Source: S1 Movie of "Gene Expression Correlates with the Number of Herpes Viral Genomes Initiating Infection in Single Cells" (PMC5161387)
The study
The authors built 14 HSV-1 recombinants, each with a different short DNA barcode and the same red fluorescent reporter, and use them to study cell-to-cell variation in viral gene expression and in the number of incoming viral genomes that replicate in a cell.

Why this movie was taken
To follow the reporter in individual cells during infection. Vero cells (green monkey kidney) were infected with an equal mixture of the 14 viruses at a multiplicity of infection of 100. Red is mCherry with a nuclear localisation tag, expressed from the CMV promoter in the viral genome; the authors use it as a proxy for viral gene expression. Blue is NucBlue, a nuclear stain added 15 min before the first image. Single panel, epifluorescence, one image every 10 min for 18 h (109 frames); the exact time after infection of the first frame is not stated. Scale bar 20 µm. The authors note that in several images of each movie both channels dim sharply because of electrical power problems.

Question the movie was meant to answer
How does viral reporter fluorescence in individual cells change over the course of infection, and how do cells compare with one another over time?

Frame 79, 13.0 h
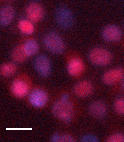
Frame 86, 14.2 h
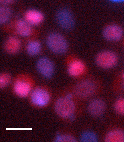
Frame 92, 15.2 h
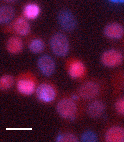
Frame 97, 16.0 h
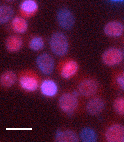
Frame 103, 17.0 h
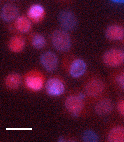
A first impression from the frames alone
Nuclear reporter is lost, regained and lost again while the NucBlue outline holds. Seen: nuclear mCherry falls by about 40% between 13.0 and 13.5 h while a haze spreads. It concentrates again at about 15.3-15.8 h as the haze shrinks, then slips once more by 17.3 h. The NucBlue outline stays nearly constant and does not condense. Known: NLS-tagged proteins leave a ruptured nucleus and return after resealing. Inference: a strongly expressing infected cell may repair its envelope late in infection, or its import may fail and recover as energy supply or pores are perturbed. It also means nuclear brightness is not a monotonic record of viral expression. Vertical movement or focus remains a real alternative in epifluorescence.

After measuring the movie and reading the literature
One infected nucleus leaks, then refills
Late in herpes infection, one cell's nucleus suddenly let its red viral reporter spill into the cytoplasm, stayed leaky for about an hour and a half, and then drew most of the reporter back in.

Late in infection HSV-1 damages the nuclear envelope; electron microscopy of Vero cells shows pores widened to as much as 400 nm (PMC6584977). Fixed cells cannot show whether a nucleus regains its barrier. In this movie one cell, 1 of 18 scored tracks, appears to do so.

No marker of a tear was imaged and no test for one can be run here, so rupture and repair are inferred. What is seen is reporter moving out and back.

At frame 80 the cell's 3xNLS-mCherry is sharply nuclear. One frame later nuclear red is 28% lower and haze covers the cytoplasm. The cytoplasm/nucleus ratio holds at 0.70±0.02 for frames 82-91, against 0.26±0.01 before. Between frames 90 and 95 the haze shrinks and nuclear red climbs from 124 to 164; the ratio ends at 0.39±0.02, so the return is incomplete. The red contour settles back on the NucBlue contour. Red summed around the cell stays roughly level. NucBlue edge slope is steady through this cycle (0.148, 0.156, 0.142), which argues against focus; NucBlue brightness, though, drifts down and correlates with the ratio at -0.64.

The reported second loss is not established: NucBlue blurs in the same frames (0.107), and the top cell is leaking beside it.

Other cells give limited help. A lower-right nucleus leaks at frames 79-81 and regains only part of its signal, with ratios that disagree by method. S2 has one weak, ambiguous edge cell; S3 could not be scored. A clear cycle is therefore absent from 2 of 2 other movies, and there is no uninfected control.

Loss and return of the permeability barrier is the best reading, at about 65%, because the same signature is the standard rupture-repair assay in uninfected cells (PMC8657813). Temporary import failure remains open; rounding of a diffuse cell fits less well, as the red matches the nucleus closely.

The source paper neither describes nor separates this. Fig 2 and S3 Fig plot one smoothed value per cell, and falls are assigned to cytopathic effect and focus. For this cell nuclear brightness fell by over a third without a matching loss of reporter; effects on the group results are untested. Searches found late envelope damage and uninfected repair, not both in one live infected cell. Confocal stacks of infected cells with the reporter, a large inert marker and BAF or CHMP4B would decide.

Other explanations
1. Import fails and recovers (energy, Ran gradient, pore gating) without a tear: about 20%. For: same redistribution. Against: loss nearly complete within 10-20 min; most neighbours unaffected. Not testable here.
2. Diffuse cell rounds up, so reporter only appears nuclear again: about 9%. For: haze shrinks as the cell looks rounder. Against: red becomes as narrow as NucBlue and centred on it (offset under 0.5 px); the one rounded leaky neighbour (top cell, from frame 97) shows an off-centre red crescent instead.
3. Focus or vertical movement: about 4% for the first cycle, a leading rival for the second loss. Against, first cycle: stable NucBlue edge. For: NucBlue brightness drift; late edge loss.
4. Neighbour overlap, spill or fusion: about 2% for the first cycle. Against: haze also lies on the side away from the bright top cell. It does affect late frames.
5. Lamp or electrical fault: under 1%; the recorded dip is frame 64 and field-wide.
A shared disturbance as trigger is open: two cells leak 10 min apart at frames 79-81, with no global intensity jump.

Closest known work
Nearest opened: PMC8657813. Uninfected HT1080 with mCherry-NLS; abrupt nuclear drop marks interphase rupture and re-accumulation marks ESCRT-dependent repair. Same signature and readout. Differs: no virus; repair curves compared at 35 min, here drop to return takes about 2.5 h.
PMC6584977 (opened): wild-type HSV-1 in Vero, 9-24 hpi, electron microscopy; pores up to 400 nm, impaired envelope, cites earlier herpesvirus envelope breakdown. Same virus, cell type and window; fixed cells, no reversal.
PMC13506004 (opened): HSV-1 entry causes nuclear DNA blebbing and envelope rupture in fibroblasts at 3 hpi; early, no late reporter return in passages read.
PMC6107581 (abstract only): ESCRT-III at the inner nuclear membrane in HSV-1 budding.
PMC11123513, PMC9617480 (abstracts only): rupture repair without infection.
Left as new: one live example of loss and return late in HSV-1 infection. Searches found no such case, within titles and abstracts of open papers only.

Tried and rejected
The automatic screen also flagged the cell first at y54 x20: rejected, a redder nucleus overlapped it and then moved away. Ring ratio after frame 97: rejected because the top cell leaks into it; the left sector is used instead. Second loss as a repeat rupture: not established. Cell at y88 x88 as a second cycle: ambiguous, the two ratios disagree. S3 traces with dips (13, 20): tracking jumps or overlap. Centre-right cell losing all red after about frame 97: terminal loss with a NucBlue ring. Illumination artefact for the two near-synchronous leaks: no field-wide change.

